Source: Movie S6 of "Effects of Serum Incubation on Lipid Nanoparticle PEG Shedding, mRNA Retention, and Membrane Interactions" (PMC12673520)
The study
The authors image single mRNA-carrying lipid nanoparticles (LNPs) by fluorescence microscopy, and test how incubation in 10% fetal bovine serum affects the particles and their interaction with a model of the late endosomal membrane. There are no cells.

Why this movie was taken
LNPs preincubated in serum (3 h, room temperature) are tethered by NeutrAvidin-biotin to an anionic supported lipid bilayer on nanoporous silica in a microfluidic channel. The buffer is exchanged to lower the pH in steps from 7.4 to 5.0, imitating endosomal acidification; the current pH is printed at lower left. TIRF imaging at room temperature. Left panel: Rhod-DOPE, a labelled LNP lipid. Right panel: Cy5-mRNA, the labelled cargo. Each bright spot is nominally a single LNP. The printed clock runs from 0.0 to 989.8 s over 99 frames, on average about 10 s apart. Scale bar 20 µm.

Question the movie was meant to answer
How, if at all, do the lipid and mRNA signals of individual tethered LNPs change as the pH is lowered, and at which pH?

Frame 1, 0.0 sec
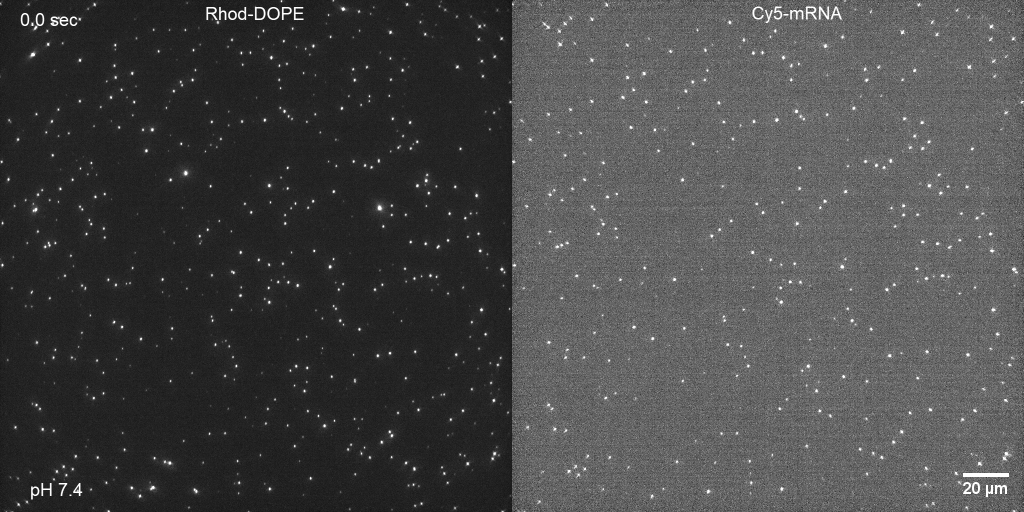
The system is a stripped-down late endosome: mRNA-carrying LNPs held by NeutrAvidin-biotin links above an anionic lipid bilayer on nanoporous silica. An LNP typically packs mRNA with ionizable lipid, alongside helper lipid, cholesterol and a PEG-lipid shell. Near neutral pH the ionizable lipid is mostly uncharged. Acidification protonates it, which should attract the particle to the anionic membrane and favour lipid mixing or fusion, a route by which mRNA may escape endosomes. Serum preincubation has probably coated these particles with proteins and may have removed some PEG-lipid, so the pH steps test whether that changes the response. Fusion should spread Rhod-DOPE into the bilayer, while Cy5-mRNA reports whether cargo stays, leaves or changes its environment.

At pH 7.4 the LNPs sit as discrete puncta with dark membrane between them, so there is no sign of widespread lipid transfer. About two thirds of the lipid puncta carry both labels, as expected of loaded particles. Others show Rhod-DOPE without clear Cy5-mRNA, so they are either empty or hold too little mRNA to rise above the noisier Cy5 background. Most of the few brightest lipid spots lack an obvious mRNA partner and are probably lipid-rich aggregates or large mRNA-poor particles; the one with a halo does hold a compact mRNA spot of ordinary brightness, little cargo for so much lipid.

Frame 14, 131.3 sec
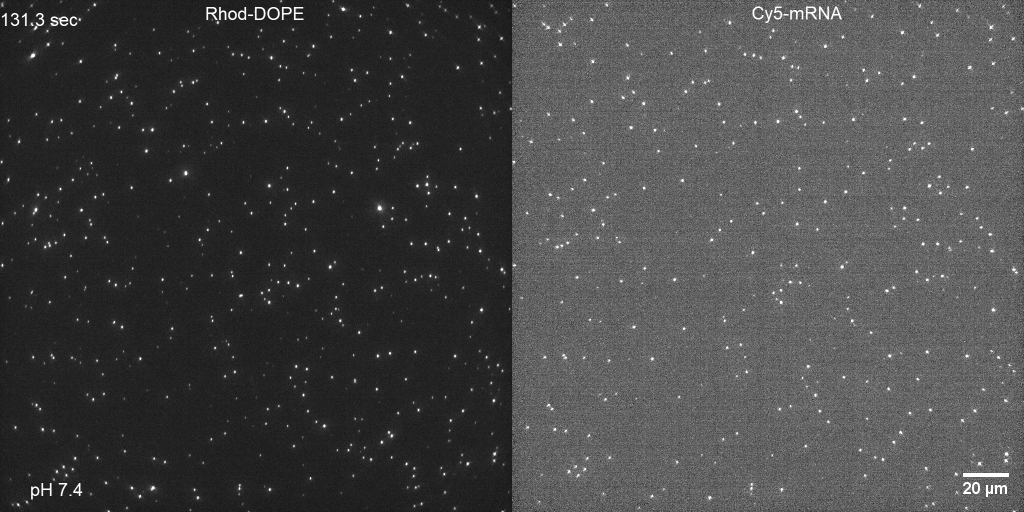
The LNPs are still at pH 7.4 and stay intact, so this stretch serves as the baseline. Roughly two thirds hold their positions throughout in both channels, and these dim by only about 10%, consistent with slow bleaching. The membrane between them stays dark, which argues against widespread lipid transfer before acidification.

A substantial minority of LNPs do not stay put. About one in ten mRNA spots steps in each 10 s, typically by about 1 µm but in the fastest cases by several µm or more, and over 90% of the steps point the same way. A short row of mRNA-carrying particles breaks up within the first 20 s because its members slide off along this direction at different speeds. Rhod-DOPE and Cy5-mRNA leave the vacated sites together, so whole particles are moving, rather than releasing cargo or fusing. The shared direction suggests that weak buffer flow drags LNPs whose few tethers slide in the fluid bilayer, while stationary ones may have more tethers or be pinned at membrane defects. Detachment and new binding could also contribute, since 10 s sampling is too coarse to follow every particle. Later losses will therefore need both channels checked before being called mRNA release.

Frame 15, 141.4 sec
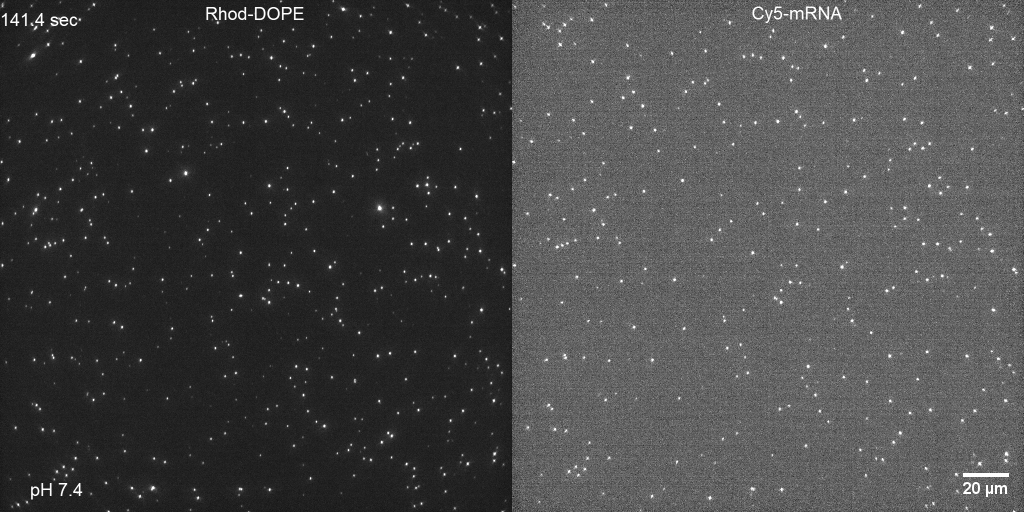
At pH 7.4 the LNPs remain intact, and this 10 s interval extends the baseline. About nine in ten keep their positions and their Rhod-DOPE and Cy5-mRNA signals, and the membrane between them stays dark, so there is no sign of cargo loss or widespread lipid transfer to the bilayer.

The change is again creep of whole particles: some 20 mRNA-carrying LNPs shift, nearly all in the direction seen before, mostly by about 1 µm and a few by 2.5 to 5 µm. One in a small central cluster shifts over 2 µm and ends up almost touching a fainter neighbour. Its Cy5-mRNA spot stays compact and about as bright, which suggests the particle moved with its cargo. A common direction favours drag by weak flow over free diffusion, and the short steps suggest that several tethers or brief pinning slow the particles. Its closeness to the neighbour is not evidence of fusion between particles: the two spots remain distinguishable, and optical resolution cannot show contact.

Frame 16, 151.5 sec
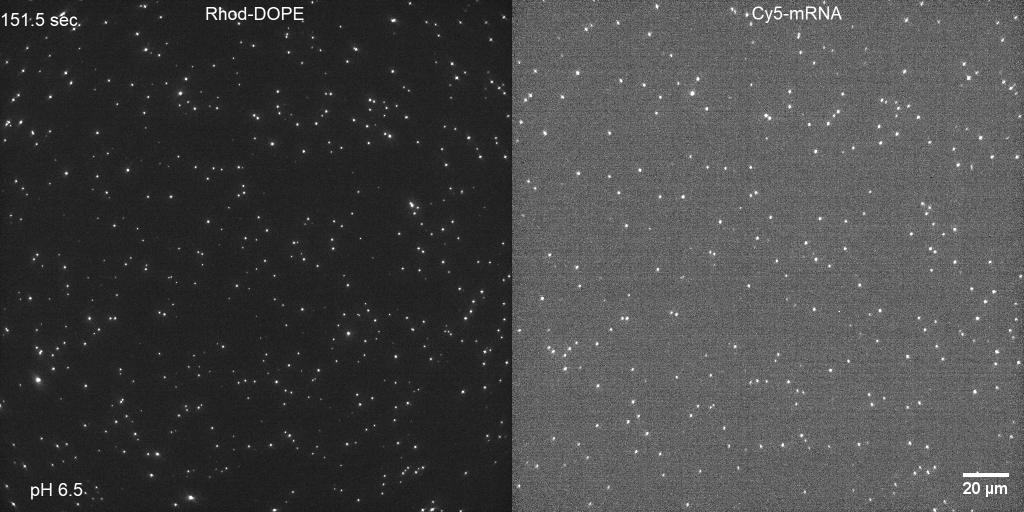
The LNPs have entered the first acidic step, pH 6.5, and they remain intact and loaded. Both labels still form compact puncta at similar density and brightness, many of them colocalized, and the membrane between them stays dark, so there is no sign yet of widespread fusion or mRNA loss. At this pH part of the ionizable lipid is probably protonated, depending on its pKa, but not enough for an immediate collective response. Any remaining PEG-lipid or adsorbed serum protein could also be keeping particle and membrane apart.

The field has moved by about 145 µm between the two frames, but roughly a third of it overlaps: the same constellation of LNPs reappears displaced as a block, including one of the bright lipid particles. Within this overlap practically every particle can be found again, 107 of 108 clear lipid puncta and all 71 clear mRNA spots, at about 90% of their earlier signal. The switch to pH 6.5 therefore neither detaches, fuses nor unloads LNPs within 10 s, and this rests on individual particles rather than only on a population comparison.

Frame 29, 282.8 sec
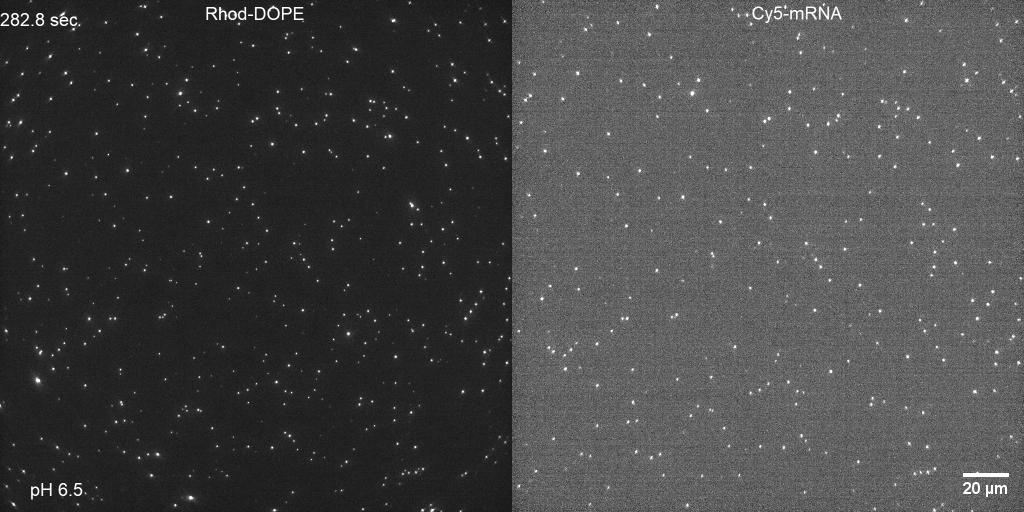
The LNPs remain intact and loaded through about 130 s at pH 6.5, so the lack of an immediate response at this step becomes the lack of a delayed one. Most still carry compact Rhod-DOPE and, where it was detectable, Cy5-mRNA of similar brightness, and the membrane stays dark. Whatever charge the ionizable lipid has gained is not driving widespread fusion; adsorbed protein may contribute, but this movie alone cannot show that. Isolated fusions could be missed, since lipid from one particle would dilute quickly in the bilayer.

The main change is again movement, in the same shared direction as at pH 7.4. While many LNPs stay fixed, several mobile ones creep by roughly 4 to 6 µm, keeping compact Cy5-mRNA spots, as expected if weak buffer flow drags LNPs whose tethers slide in the fluid bilayer. The share of mRNA spots that step in each 10 s falls from about 10% early in this step to 5-7% later, so mobility is only slightly lower than before acidification and no collective pinning to the membrane has set in.

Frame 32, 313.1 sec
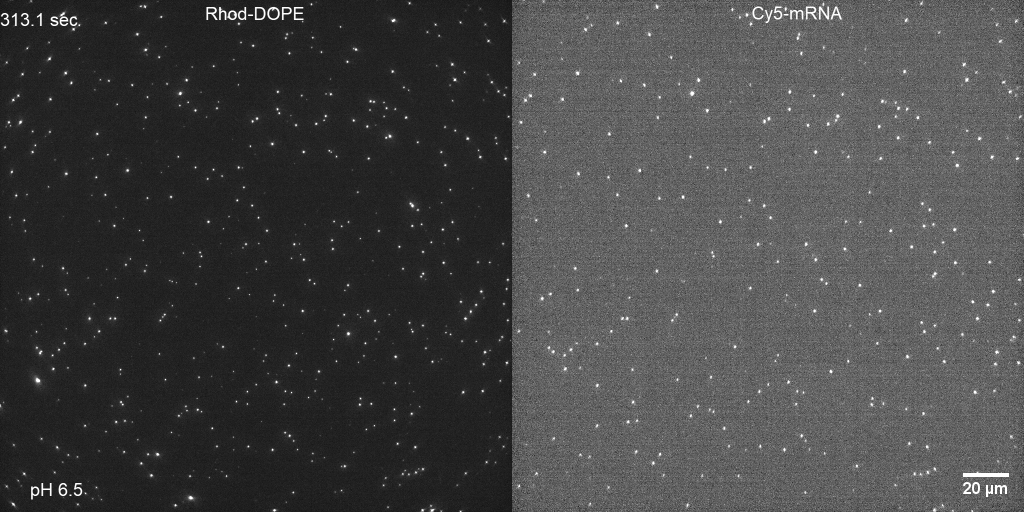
The LNPs stay intact and loaded at pH 6.5. Their Rhod-DOPE and Cy5-mRNA puncta remain compact and similarly bright, and the membrane between them is still dark, so another 30 s brings no widespread fusion or mRNA release.

Mobile LNPs keep creeping in a shared direction past fixed neighbours, but at different rates. One carries its mRNA about 5 µm in 30 s, while another shifts nearly 2 µm in the first 10 s and then stops. Weak flow pulling on tethers that slide in the fluid bilayer would explain the direction; different tether numbers and intermittent pinning probably explain the uneven pace.

One mRNA-carrying LNP appears where no Cy5-mRNA spot had been and then drifts about 7 µm the same way over 20 s. It may have bound from solution or made a fast step from nearby, so particle turnover may be small but not zero. Elsewhere, a drifting LNP closes on a nearly fixed one until their spots almost touch, without evidence of fusion between particles.

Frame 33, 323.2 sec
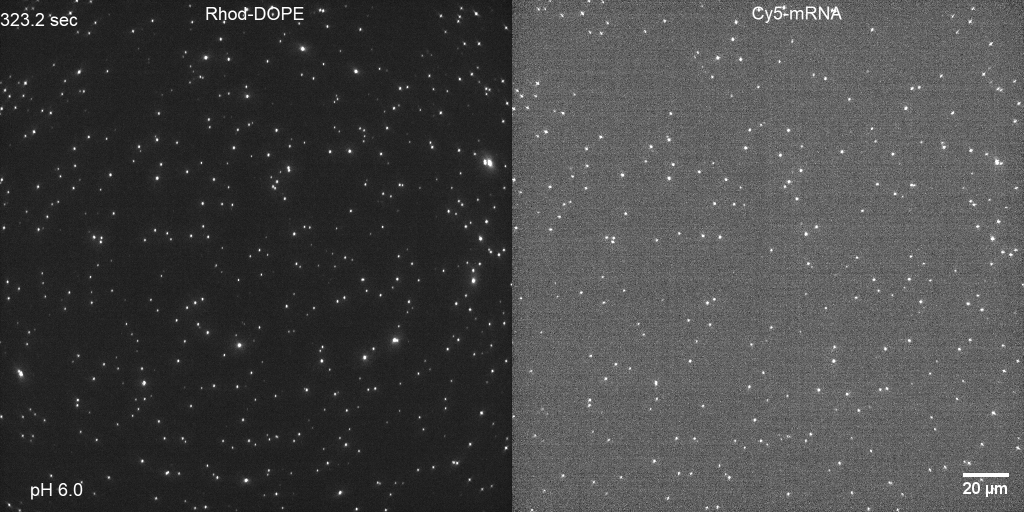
The LNPs have just been stepped to pH 6.0, and as a population they still hold their lipid and mRNA. Both labels remain in compact puncta, many colocalized and at roughly the same density as at pH 6.5, and the membrane between them stays dark. Ionizable lipids in many LNPs have apparent pKa values around 6 to 7; for MC3 particles about 80% of the accessible ionizable lipid is charged at pH 6.0 (PMC11363135). A substantial share is probably now protonated here too and drawn to the anionic bilayer. That charge has not triggered an immediate collective fusion or mRNA loss, though a response may need more time for close contact to form, especially through adsorbed protein.

Unlike at the step to pH 6.5, no convincing part of the earlier pattern can be recognized in either channel, most likely because the field has moved further, so individual LNPs cannot be followed across this step. This field holds more very bright, sometimes paired lipid spots, at least one carrying Cy5-mRNA. They are probably aggregates already present here, rather than LNPs that merged within 10 s.

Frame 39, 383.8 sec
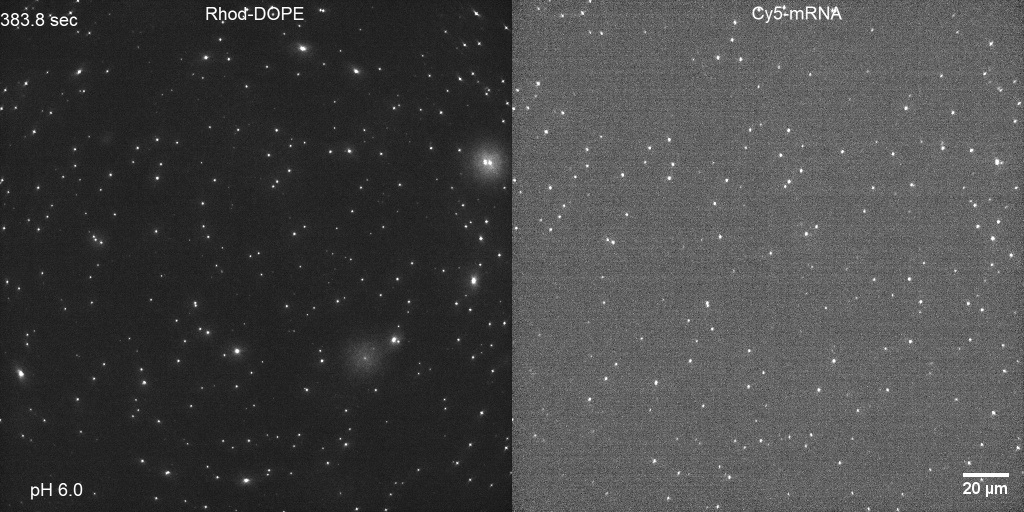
The LNPs are fusing with the membrane at pH 6.0, the first clear acid response here. It starts about 20 s after the switch: small Rhod-DOPE hazes appear from 343 s and lipid puncta drop fastest between 333 and 354 s, so that nearly 40% of the roughly 345 present at 333 s are gone by 383.8 s. A lag before a burst of fusions also occurs with MC3 LNPs on an early-endosome mimic (PMC11363135). Ordinary LNPs leave only brief, faint hazes, probably because little lipid dilutes quickly. Within the last 10 s, a very bright particle in the lower right collapses into a cloud nearly 20 µm wide with a dim central spot, as expected for lipid entering and diffusing through the fluid bilayer. A cloud also forms around the bright pair near the right edge; its strongest mRNA spot belongs to the member that keeps most of its lipid, so it says little about cargo retention.

Many mRNA spots vanish too, while others stay. Bleaching is unlikely, since longer imaging at pH 6.5 caused no such loss. Fusion followed by mRNA escape is probable, but detachment could explain losses without a cloud. The staggered timing suggests particles differ in ionizable lipid charge, protein coating or membrane contact.

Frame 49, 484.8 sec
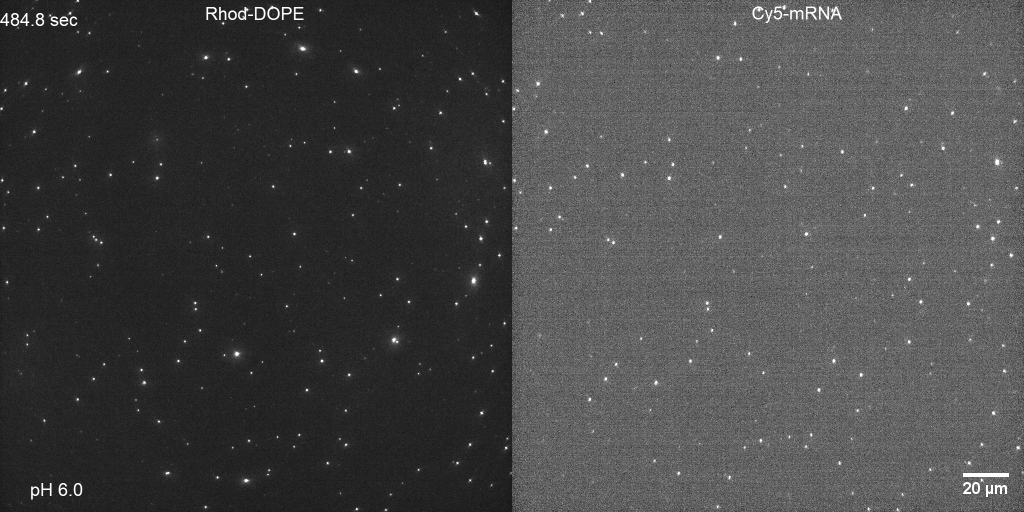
The LNPs keep fusing at pH 6.0, one by one and at a falling rate. Somewhat over a third of the lipid puncta seen at 383.8 s are gone by 484.8 s, most of them before about 445 s; counted from the start of the response, about 60% have been lost. The two earlier Rhod-DOPE clouds widen and fade within tens of seconds, as expected for lipid diffusing through a fluid bilayer, and one member of the bright pair at right is left with little lipid. A very bright particle at the far left stays intact until it too collapses into a cloud at about 434 s, with no clear mRNA partner.

Cy5-mRNA spots also disappear in large numbers. Where loaded LNPs lose their lipid at this pH, typically about a third of the mRNA signal stays behind, which favours fusion with partial release over detachment; MC3 particles on a similar bilayer retain about 30% (PMC11363135). Lipid and mRNA loss need not coincide: at 484.8 s an LNP in the upper left shows a lipid haze while its mRNA spot persists.

The creep of mobile LNPs also stops. From about 424 s almost no particle shifts, so charge attraction has probably pinned the survivors to the membrane, or the mobile ones were lost. Several bright particles and many loaded LNPs still resist.

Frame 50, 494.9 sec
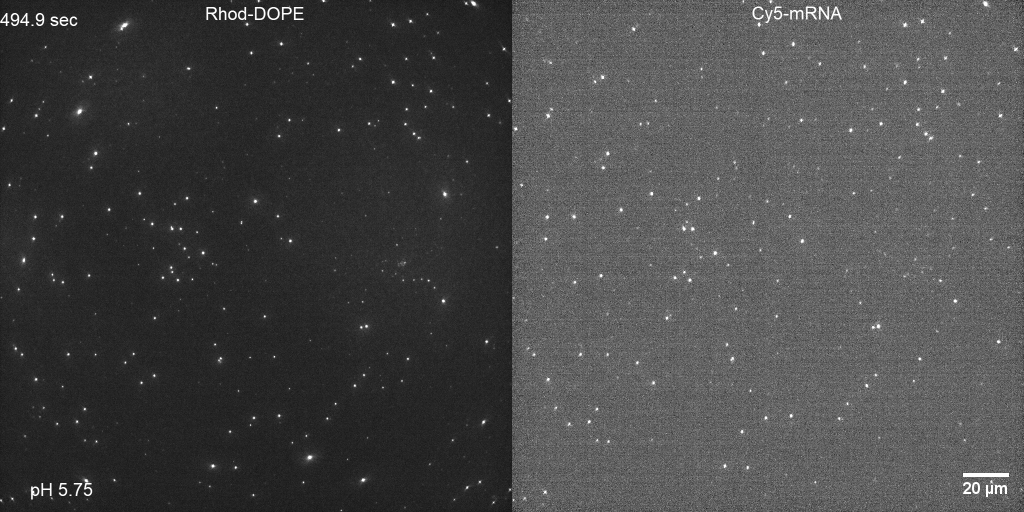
The LNPs have just been stepped to pH 5.75, and those that outlasted pH 6.0 show no immediate collapse as the label changes. Compact Rhod-DOPE puncta remain, many with Cy5-mRNA partners, so a resistant, loaded fraction persists even though more ionizable lipid should now be protonated. Most of the field is new, but a narrow strip, about a fifth of the image, overlaps the previous one: 12 of 13 clear lipid puncta and all 7 clear mRNA spots there survive the switch, including the bright lipid particles.

The newly exposed area is about as poor in lipid puncta as the depleted field at the end of pH 6.0. LNPs were thus lost across the membrane and not just where they were being illuminated, which further weakens bleaching as the cause of lipid loss. The new area does hold more mRNA spots than the previously lit field, so bleaching probably contributed to the Cy5 losses, though local variation is possible.

Broad, faint Rhod-DOPE hazes, in the upper left and right of centre, raise the membrane background slightly. They are probably lipid from recent fusions spreading in the bilayer, though uneven illumination could contribute. A granular patch of weak lipid spots at right, with faint mRNA nearby, may be remnants of a disrupted aggregate, but its origin was not seen.

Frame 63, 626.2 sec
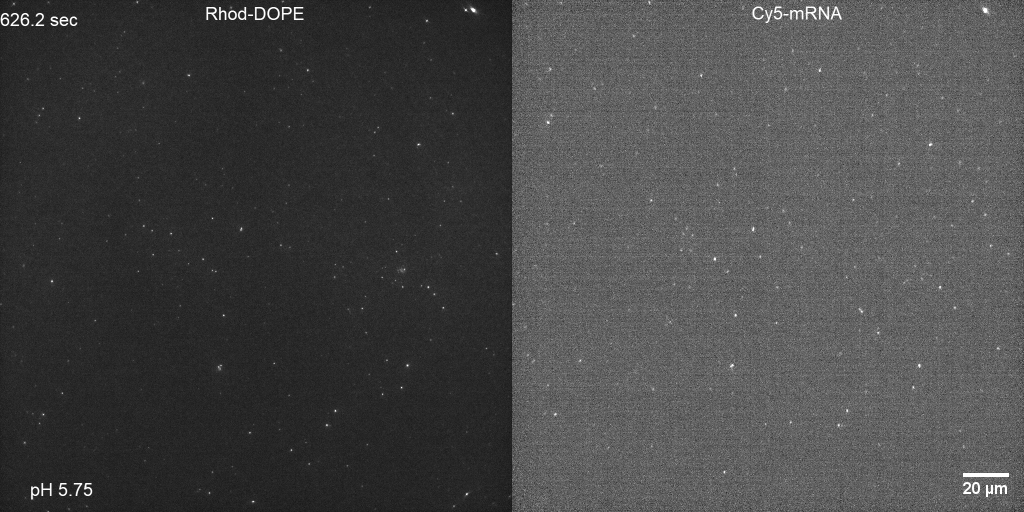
Most of the LNPs that withstood pH 6.0 now fuse with the membrane, in the most synchronous response so far. About half of the lipid puncta vanish within the first 10 s and over 60% within 20 s, while Rhod-DOPE hazes appear across the bilayer, several where puncta had been. A bright particle near the centre holds out until at least 525 s, then collapses into a haze by 535 s. The hazes spread and fade, and later losses are slow, a burst and plateau that bleaching would not easily produce. The response lags the pH label only briefly, probably because these particles needed lower pH to gain enough charge.

Cy5-mRNA also falls widely, so cargo probably escapes: where lipid is lost in the first 10 s, a little under half of the mRNA signal typically remains after 20 s, and less later. In the upper left, one LNP loses most of its lipid in a small haze between 606 and 616 s, while more than half of its mRNA signal stays as a clear spot, stronger evidence that lipid transfer can precede complete release. A minority, including a very bright loaded particle at the top edge, still resist.

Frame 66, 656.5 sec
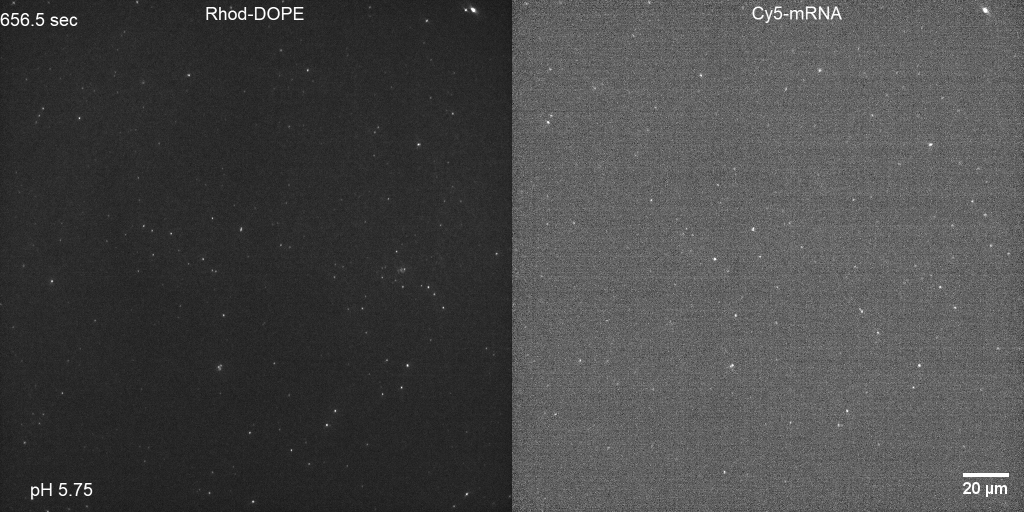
The LNPs have settled into a plateau at pH 5.75: those that survived the burst mostly keep their positions and compact Rhod-DOPE signal, and no new wave of fusion follows. Waiting longer at this pH adds little, so the survivors probably differ lastingly from those that fused, for example in ionizable lipid content, adsorbed protein or membrane contact. The large loaded particle at the top edge is still among them.

One late responder, in the lower left, loses most of its lipid signal within the first 10 s while its Cy5-mRNA dims, which fits fusion with at least partial cargo loss; no distinct haze shows, so partial detachment is also possible. In the upper left, the mRNA left behind after lipid loss is still there 30 s later, suggesting cargo can linger at the membrane, perhaps bound to residual ionizable lipid. Several faint mRNA spots weaken gradually in place, through slow release or some Cy5 bleaching, which this interval cannot separate.

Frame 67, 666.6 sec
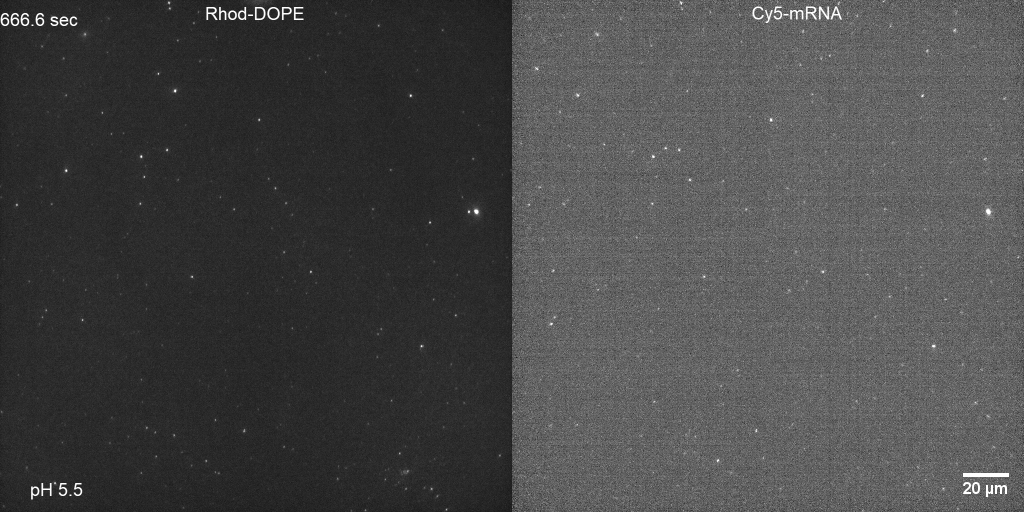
The LNPs that survived pH 5.75 show no immediate response to pH 5.5. Many can be followed individually, because the new field overlaps the old one by about 60%. The same constellation reappears displaced as a block by about 90 µm, with the granular lipid patch and the large loaded particle with its small lipid neighbour. This directly supports a stage move, rather than particle turnover, at this step.

Within the overlap, all 21 clear lipid puncta and 17 of 19 clear mRNA spots are found again, and no fresh haze appears. The mRNA left behind by lipid loss also persists, so the buffer exchange has not washed it away.

The newly exposed strip, unlit while the previous field was imaged at pH 5.75, is similarly sparse in lipid puncta. Its mRNA spots are also no denser and no brighter than in the strip that had been lit, which argues against bleaching as the main cause of either loss. A few mRNA spots there have little or no lipid signal, probably further cargo remnants, though their histories were not seen. As at pH 5.75, a response could lag the label.

